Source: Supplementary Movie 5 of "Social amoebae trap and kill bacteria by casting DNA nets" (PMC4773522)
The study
The authors use the social amoeba Dictyostelium discoideum to study innate immune defence in its multicellular slug stage, where Sentinel (S) cells are the phagocytic cell type. They ask, among other things, about reactive oxygen species (ROS).

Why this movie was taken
It is a live assay for ROS. Slugs were gently broken up into single cells and small clusters and given 3 µm silica beads coated with two dyes: Alexa Fluor 594 (red, ROS-insensitive reference) and OxyBurst Green (non-fluorescent until oxidised by ROS, then green; red plus green overlay looks yellow). Cells are unlabelled and seen in grey transmitted light, so S cells are not marked separately. The strain and any added stimulus are not stated for this movie. Single panel with a white box marking one region. Time-lapse at 22 °C; printed clock 0 to 240 min; Methods give 5 min intervals, but about 25 distinct frames suggest roughly 10 min. Scale bar 5 µm.

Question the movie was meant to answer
Does the colour of the beads change over time, and if so, which beads, when, and where are they relative to the cells?

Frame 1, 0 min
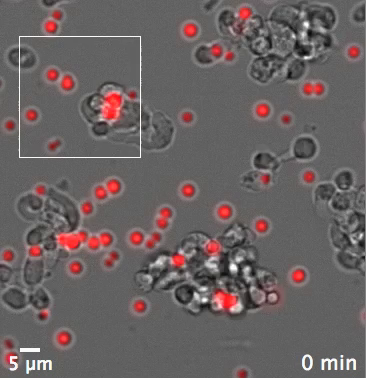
These are cells from a Dictyostelium slug, a migrating multicellular body in which most cells are prestalk or prespore cells committed to building the fruiting body. From earlier work, a small minority, the Sentinel (S) cells, stay phagocytic, moving through the slug and taking up bacteria and toxins. In phagocytes generally, membrane NADPH oxidases (Dictyostelium has NoxA, B and C) pass electrons from NADPH to oxygen, making superoxide inside the phagosome or outside the cell. The coated beads act as both prey and sensor: Alexa Fluor 594 shows where each bead is, and OxyBurst lights up only if ROS reach its surface. Beads lying free report background oxidation.

At time zero no bead shows OxyBurst signal, so no oxidation is detectable, even next to cells. The dissociated cells remain partly in clumps, some rounded and others elongated, and one pair is still joined by a thin strand. Many beads lie free, but several crowd together on or within cell groups, including the boxed one, so contact has already begun. Transmitted light cannot settle whether these beads are engulfed or merely attached, nor which cells are S cells. If oxidation is cell-driven, cell-associated beads should switch on first while free ones stay unoxidised.

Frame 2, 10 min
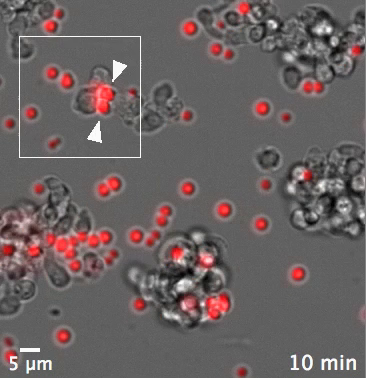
The cells are crawling and re-sorting faster than any oxidation appears. Every bead still lacks OxyBurst signal, so ten minutes of contact has not produced detectable ROS, inside or outside the cells. NADPH oxidase may not yet be assembled around these beads, or its output may still be below the dye's threshold.

Cell movement now helps separate carried beads from those merely touched. The boxed beads, two of them now marked by arrowheads, shifted along with their cells while free beads barely moved, so they are firmly held or engulfed. By contrast, the cells touching two other sets of beads, near the upper clump and the former joined pair, moved off and left them behind.

The lower group has rounded into a compact mass with its beads, while clumps at the left and right edges have spread over beads that previously lay free or at cell margins. Dissociated slug cells probably do this through actin-driven motility and renewed cell–cell adhesion. It also exposes more cells, possibly including S cells, to beads.

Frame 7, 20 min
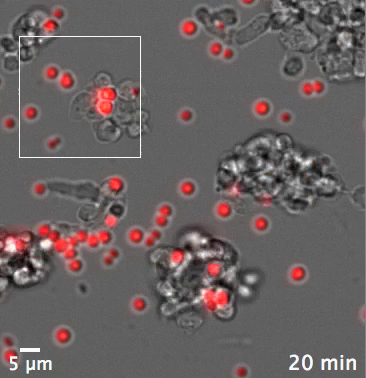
The dissociated cells are reaggregating and sampling more beads, and the first trace of oxidation is just detectable. Both marked beads in the boxed group now carry a very weak OxyBurst signal at their centres, strongest on the lower one; neither did at 10 minutes, and no other bead shows it. It is barely above background and must persist, but it would fit NADPH oxidase starting to act around beads held since the start. The tight cluster in the lower clump, held equally long, shows none.

In the boxed group, the neighbouring cells have drawn in around the two marked beads, leaving behind an outer bead they had touched. The left clump likewise contracted away from a row of beads, so its earlier spreading did not amount to uptake of them. The lower clump reshaped yet kept several beads, consistent with firm attachment or engulfment.

The right-hand clump crept more than a cell length toward the centre, sweeping up a formerly free bead, and a nearby lone cell has apparently joined it. Motility and cell–cell adhesion probably drive this gathering. Contact is selective or reversible, and usually not enough to produce quick oxidation.

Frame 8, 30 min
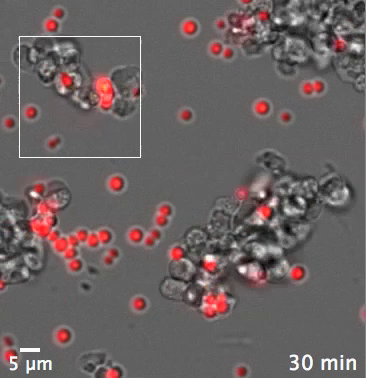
Oxidation becomes clearer on a bead held by cells. In the boxed group, the upper of the long-held beads now has a faint OxyBurst signal overlapping its reference dye, about twice the trace seen at 20 minutes, while free beads show none. The weaker trace on the bead below is no longer apparent, perhaps because the beads have been rearranged. This fits ROS made locally, probably by NADPH oxidase around the bead, and argues against general oxidation of the medium. The signal is weak and must persist to count as a response. Other cell-held beads, including the tight cluster in the lower clump, remain unoxidised, so holding a bead is still not sufficient. The responding cell could be an S cell, but nothing here identifies it.

Meanwhile reaggregation speeds up. The right-hand and lower clumps have met and now form one irregular mass, and cells from above have moved into the box, reaching a formerly free bead pair and the marked beads. The elongated cell near the left clump has left its original place, apparently joining that clump, and a bead it had touched stays behind, again showing that contact is reversible.

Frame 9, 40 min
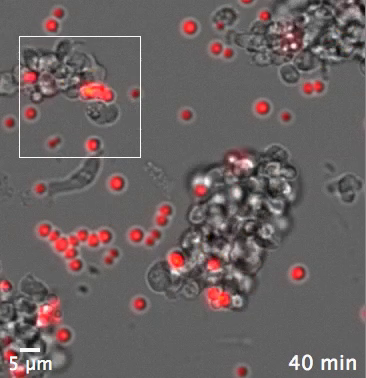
Oxidation now persists and spreads, but only among beads that cells are holding. In the boxed group, the OxyBurst signal seen at 30 minutes remains on a bead of the long-held set, now strung along the edge of the cells. Faint signal also appears on a bead in the tight cluster of the lower mass, and on another at that mass's left margin. Free beads, including the row and one just left behind by the boxed cells, show none. This strengthens the case for locally made ROS, probably from NADPH oxidase assembled gradually around individual beads; neighbouring held beads still differ. Whether the ROS form inside phagosomes or at the cell surface remains unresolved.

The merged mass has compacted into a rounded aggregate, leaving a few cells and an edge bead outside. The left clump has apparently moved about 20 µm away, carrying some beads and abandoning the row. A newly visible elongated cell has a bead at its tip that was absent there before, probably transported by it.

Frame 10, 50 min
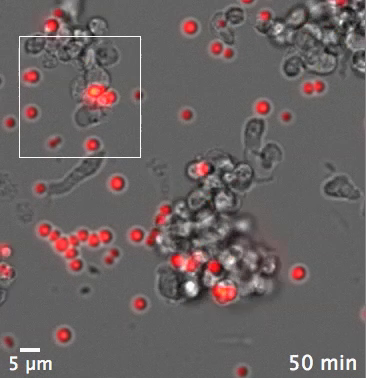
Oxidation is now sustained around two groups of held beads. In the boxed group, a third consecutive frame shows OxyBurst signal, on the upper bead, and the string of beads has been gathered into a compact cluster between cells. The tight cluster in the lower mass also keeps its signal and now sits within a rounded, cell-like outline, which suggests engulfment but does not prove it. Continued NADPH oxidase activity at these beads is likely, though oxidised dye could also simply stay lit after a brief burst.

The left-margin signal reported at 40 minutes is no longer clear, so it should not yet count as a response. A bead that the boxed cells held and have now dropped remains unoxidised, as do free beads.

The lower mass has loosened again, shedding motile cells at its top and spreading onto a previously free set of beads, none yet oxidised. Boxed cells have moved up onto another free pair, while the left clump has largely left the field, leaving beads behind.

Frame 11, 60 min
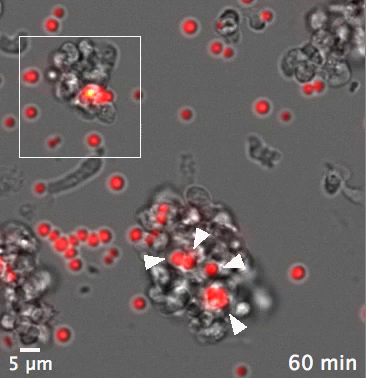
Oxidation strengthens around one bead in the boxed group, so ROS production there has probably continued rather than ending in a brief early burst. Its OxyBurst signal now clearly overlaps the reference dye, while the bead beside it shows little, which points to a very local source such as NADPH oxidase at one phagosome or contact site. The boxed cells have contracted around these beads and let go of the free pair above, which remains unoxidised.

The lower aggregate has compacted again, drawing in the cells it had shed. Cells now overlap two bead pairs at its left margin, and none of these beads shows oxidation. The tight cluster's signal looks weaker than at 50 minutes, so calling it sustained was premature; a focus change is possible, since oxidised dye should not readily revert. The other newly arrowed beads remain unoxidised despite being surrounded by cells.

A large aggregate carrying beads now occupies the left edge, probably the earlier left clump returning with more cells.

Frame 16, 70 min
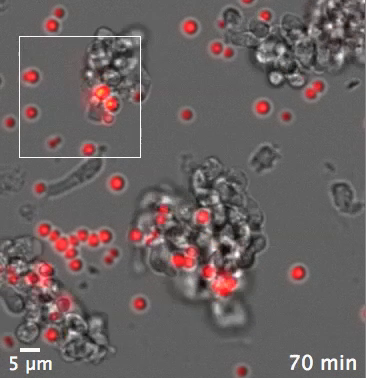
ROS production in the boxed group now reaches a second bead. The cluster has opened up enough to tell its beads apart: the upper bead keeps its OxyBurst signal, and the neighbour below it, which showed little at 60 minutes, now has a clear signal at its centre. A third, fainter bead beside them does not. NADPH oxidase has probably become active around a second bead, in the same cell or an adjacent one, although the earlier crowding could have hidden some of this signal. Most of the boxed cells have moved away from these beads and onto a formerly free bead, leaving the oxidised ones at the group's trailing edge.

Contact alone still does not trigger oxidation. The left aggregate has advanced roughly 15 µm, displacing a formerly free bead, yet its many beads remain unoxidised. The lower aggregate has pushed cells upward and a bead has become visible among them, also unoxidised; its tight cluster shows at most faint flecks. Free beads show none.

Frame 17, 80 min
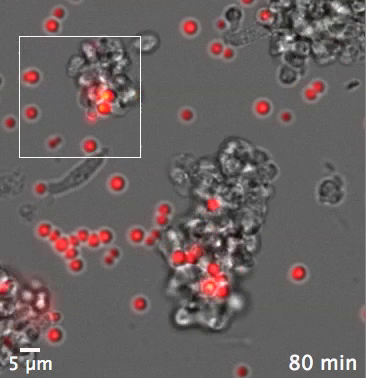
ROS exposure is now sustained at two beads in the boxed group. Both keep an OxyBurst signal, stronger than at 70 minutes, while adjacent held beads show little or none. NADPH oxidase has probably continued to act at these two, although the dye accumulates and does not report the current rate. The boxed cells have closed around them again, so the beads I described as left at the trailing edge were not being abandoned.

The lower mass's tight cluster has opened, revealing one bead with clear OxyBurst signal at its centre beside unoxidised neighbours. This suggests that its earlier faint signal was real but obscured by crowding or focus. Such bead-by-bead differences point to a very local source, possibly individual phagosomes.

The lower mass has lengthened, apparently taking in a nearby lone cell, and withdrawn from the beads at its left margin. These stay in place, unoxidised, so its cells had only covered them. The left aggregate has also retreated, carrying many beads from view.

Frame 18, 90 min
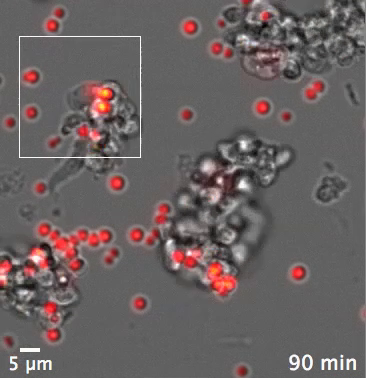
ROS exposure deepens in both responding groups. The boxed group's two beads have brightened by half or more since 80 minutes, so ROS production there has probably continued. In the lower mass's tight cluster, where only one bead was clearly oxidised before, the upper bead and at least two packed below it now carry OxyBurst signal. NADPH oxidase has probably become active around more beads, although improved focus could have revealed earlier oxidation, and packing makes it uncertain whether the upper bead is the formerly separate, unoxidised one. Cells below the cluster have drawn away, leaving it at the mass's edge, yet a second held group only about two cell widths away remains unoxidised. The difference probably lies in the individual cell or phagosome, not in membership of the aggregate.

The boxed cells have stretched down to the elongated cell, and a formerly free bead there appears to have been pulled in, without clear oxidation so far.

The left aggregate has returned with its beads and reached the row. One bead at its front now shows a weak OxyBurst centre, the first in that aggregate, but it lies under cells and must persist. The upper-right clump has spread toward nearby beads without a response, and free beads remain unoxidised.

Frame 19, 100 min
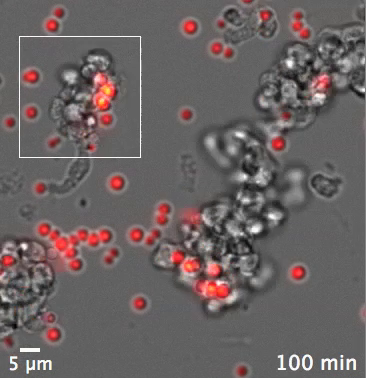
ROS exposure in the lower mass no longer looks confined to its tight cluster. A bead where the second held group sat, unoxidised at 90 minutes, now carries OxyBurst signal. That group may contain a newly responding cell or phagosome, but beads have been reshuffled: the bead now just above the tight cluster, where a clear signal sat at 90 minutes, shows none. Oxidised dye should not revert, so that oxidised bead has probably been moved, or cell cover and focus change what can be seen. A central bead in the tight cluster is still oxidised, while its neighbours show little.

The boxed group's two responding beads stay strongly oxidised and barely move, while most surrounding cells shift from one side of them to the other. A cell that stays put may hold them, but attachment to cell surfaces is not excluded.

Reaggregation has accelerated: the upper-right clump advanced, leaving a few cells behind, and now meets the stretched lower mass. Adhesion, perhaps with cAMP-guided chemotaxis, could drive this. It swept over a free bead pair and apparently pushed another bead about 10 µm, without oxidising them. The left aggregate withdrew from the row, whose beads also remain unoxidised.

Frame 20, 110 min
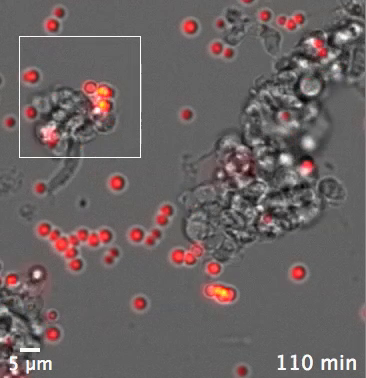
The main aggregate has separated from its oxidised beads, so strong OxyBurst signal no longer requires visible contact with it. The mass drew upward by several cell lengths and fused more fully with the upper-right clump, probably through adhesion and collective motility. It left the tight cluster behind as a compact packet, with bright oxidation along its middle and no clear cell outline. The beads may have been shed after ROS exposure or released by a cell that lysed. Residual membrane or extracellular material could hold them together; a very thin cell is also possible. This weakens my earlier inference that the cluster was engulfed, and the dye would stay lit even if ROS production had stopped.

The bead I called newly oxidised in the second group at 100 minutes is not supported: the beads left there now show no clear signal.

In the boxed group, the two responding beads keep their signal at the edge of the contracting cells. Undisturbed free beads remain unoxidised, still arguing against general oxidation of the medium.

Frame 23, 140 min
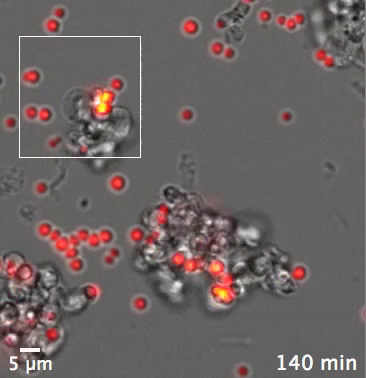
The main aggregate re-engages the oxidised packet it had abandoned. At 110 and 120 minutes the packet lay still and kept its OxyBurst signal without visible cells, so the signal records past ROS exposure; this stillness also makes a hidden, crawling cell less likely. A cell touched it by 130 minutes, and by 140 minutes the mass had spread back over it and pulled it into a more compact shape. The separate bead just above it, bare and unoxidised at 110 to 130 minutes, now has a clear oxidised centre, and two beads at the mass's left margin show weaker ones. All appeared as cells covered these beads again. New, local ROS, probably from NADPH oxidase in the arriving cells, would explain this, but overlying cells may exaggerate the brightness, so persistence matters.

The fusion I described at 110 minutes was only a temporary bridge: the upper-right clump broke away by 120 minutes and withdrew, uncovering an unoxidised bead pair. A single bead within the former bridge was also left in place, unoxidised, so it had merely been covered.

In the boxed group, the two responding beads remain bright as cells regroup around them, while dropped beads stay unoxidised. A cell from the left aggregate has extended outward with an unoxidised bead at its tip.

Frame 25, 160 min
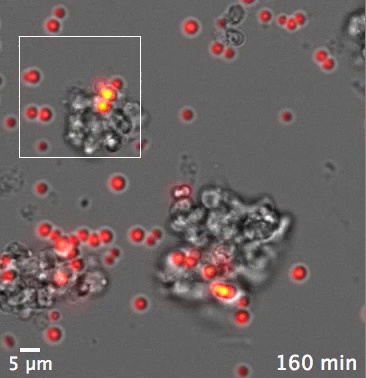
Oxidation is now spreading weakly beyond the strongly lit beads. In the lower mass, the separate bead above the packet keeps an oxidised centre, dimmer than at 140 minutes but well above any free bead. At the left margin, the inner bead brightened at 150 minutes and is fainter again now, and the outer bead shows a trace. NADPH oxidase in cells that returned around 140 minutes is a plausible source, although cell cover and focus make the readings vary.

In the boxed group, the two responding beads keep strong signal as cells close over them, then draw back to one side. The beads move little, so a stationary holder or shared adhesive material is still possible. The oxidised packet is squeezed into a smooth oval with a tight outline, which could mean re-engulfment or compression between cells. Two beads now lie exposed just outside it, much less oxidised, probably expelled as it compacted.

The mass carried a bead pair about 8 µm upward, unoxidised, and freed another at its right edge. The left aggregate withdrew, dropping beads, then surged back onto the row. One row bead under its cells now has a weak oxidised centre, while its neighbours show little. Transport and contact therefore remain separable from oxidation.

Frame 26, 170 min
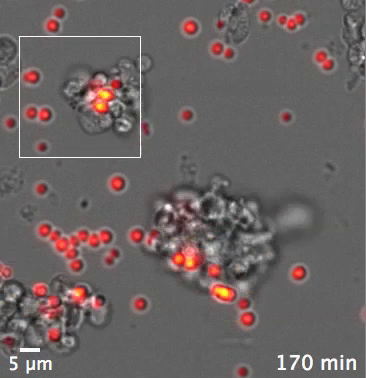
ROS exposure is widening in the lower mass. The two beads held near its left margin, weakly oxidised since about 140 to 150 minutes, now carry clear OxyBurst signal, strongest in the inner one. A cell or phagosome with active NADPH oxidase is probably responding there. A bead at the front of the left aggregate also shows an oxidised centre, the clearest there so far. Refraction by overlying cells can brighten beads, so these levels need to persist once the cells move off.

The left aggregate has withdrawn from the row, leaving its beads in place. The row bead that lit up under its cells at 160 minutes has dimmed by half and is now barely above the free beads; the other row beads stay unoxidised. Contact therefore usually fails to trigger a lasting response. The lower mass has drawn away from its oxidised packet, yet the packet keeps its smooth oval outline. Compression between cells is now less likely; a holding cell or retained adhesive material fits better.

The boxed cells have spread back around their two oxidised beads, whose signal is little changed.

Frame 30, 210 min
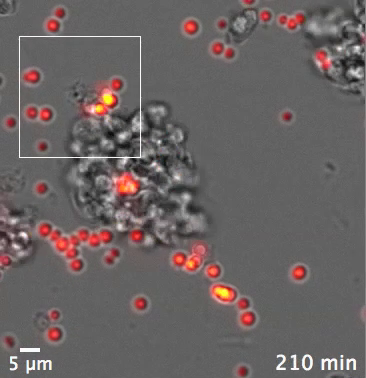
The aggregates are now fusing, and the combined mass both collects beads and oxidises some of them. The lower mass climbed to the boxed cells by 180 minutes and absorbed most of them, probably through adhesion and perhaps cAMP-guided movement. It swept up several formerly free beads, lined them up by 190 minutes and packed them into a tight cluster by 200 minutes. The cluster then moved about 10 µm as a unit, so it is firmly held or engulfed. OxyBurst signal appeared in it at 200 minutes and is stronger at 210, close to that of the inner left-margin bead. NADPH oxidase acting on these newly gathered beads is likely, though cell cover may exaggerate the signal.

The boxed group's two beads stay strongly oxidised, now at the mass's edge with little cell cover. The packet also stays lit and still without visible contact with the mass, consistent with retained oxidised dye.

The widening seen at 170 minutes is confirmed now that the mass has moved off: the inner left-margin bead keeps clear signal, and the outer bead and the separate bead above the packet keep weaker signal. All three were blank when last exposed, at 110 to 120 minutes. The left aggregate's bead can no longer be checked. The returning upper-right clump covers a bead pair without clear oxidation.

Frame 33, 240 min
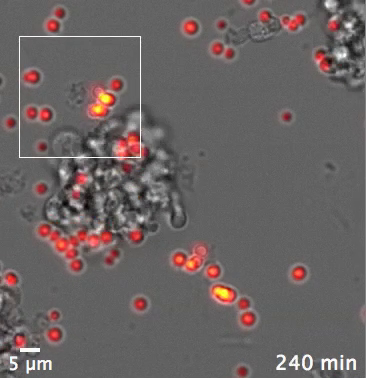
The system ends with strong oxidation confined to a few beads that cells handled, and weaker oxidation on several more. The cluster gathered in the mass peaked at 220 minutes, when two of its beads were as bright as the inner left-margin bead, weakened at 230 and keeps only a faint spot now. Signal through four frames makes a real local response likely, probably from NADPH oxidase. Its decline is unexpected for oxidised dye and may reflect focus, cell cover or separation of the beads. The cluster was carried about 10 µm toward the boxed beads and has loosened, so one stable phagosome holding all of them is unlikely.

The mass briefly spread around the boxed pair, then withdrew, leaving both beads strongly oxidised, almost unmoved and without an obvious covering cell. Like the abandoned packet, they probably retain dye oxidised earlier, so their brightness no longer shows current ROS production.

Cells press against the bead row. Of its beads, only the one lit since the left aggregate's visit at 160 minutes clearly stands out, weakly. The upper-right clump left and returned to its bead pair without convincing oxidation. Free beads argue against general oxidation; whether S cells were responsible remains untested here.

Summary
Dissociated slug cells touch, hold and carry silica beads while reaggregating by motility and adhesion. ROS made near a bead, probably by NADPH oxidase, should oxidise its OxyBurst coating, leaving a lasting mark. Contact at 0–10 min produced no signal. A trace appeared on the two marked beads of the boxed group at 20 min, and a faint signal there was clear from 30 min. By 70–80 min both boxed beads were responding, and the lower mass's tight cluster, weakly lit from 40 min, had one clearly oxidised bead. Several cluster beads carried signal by 90 min, while others held nearby did not.

At 110 min the lower mass abandoned this oxidised packet, covered it again by 140 min and left it again by 170 min. During that return, three nearby beads began to light up. Around 180 min the mass absorbed most of the boxed cells, then gathered a bead cluster that carried signal from 200 to 230 min. At 240 min the boxed pair and the packet remain bright, largely free of visible cells, so they record past oxidation rather than current ROS production. Most other beads were covered, carried or dropped without a convincing response.

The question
Yes, some beads change, but the movie only partly explains why. None is oxidised at 0 or 10 min; a trace appears at 20 min, faint signal at 30–40 min, clear signal in the boxed pair at 70–80 min, and strong signal in the boxed pair and packet from about 110–120 min. Two left-margin beads and a separate bead of the lower mass follow at about 140–170 min, and one bead of the row at 160 min; at 240 min the inner left-margin bead is clear and the other three are weak. All had been in contact with cells. Free beads show no comparable change; the brightest untouched one drifts up only slightly, which argues against general oxidation of the medium. Contact is not sufficient. The movie cannot show whether the beads were inside cells, whether S cells responded, or which enzyme made the ROS. In the paper's Supplementary Movie 6, the NoxABC-KO slug shows about a quarter as many ROS spots per area as the wild-type AX4 and AX2 slugs. This supports NADPH oxidase as a main slug source, though in a different assay with one slug of each strain.

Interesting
First, the packet stays together after the mass leaves (110 and 240 min). A cell remnant, a thin cell or released DNA could bind it. S cells release DNA traps in a NADPH-oxidase-dependent way (PMC4937021), and in the paper's Supplementary Movie 2 LPS-treated aggregates gather latex beads into clumps with signal from the DNA dye propidium iodide, then move off and leave them. That resembles this packet, but no DNA dye was used here. Membrane and DNA dyes, with DNase treatment, would separate these possibilities.

Second, neighbouring held beads differ strongly (80–90 min). ROS may be confined to single phagosomes or contact sites, although uneven dye loading is possible, and cell cover changes how bright a bead looks. I am moderately confident the difference is real. Confocal imaging with a membrane marker, uniformly oxidised control beads and *nox* mutants would test it.

Third, the moving mass leaves its most oxidised beads behind. Slugs shed S cells as they migrate (PMC5890168), so responding cells might be similarly excluded here. This is speculative: unoxidised beads are dropped too, and no shed cell is identified. Tracking S cells labelled with ethidium bromide, which they take up (PMC5890168), would show whether they stay with the oxidised beads.

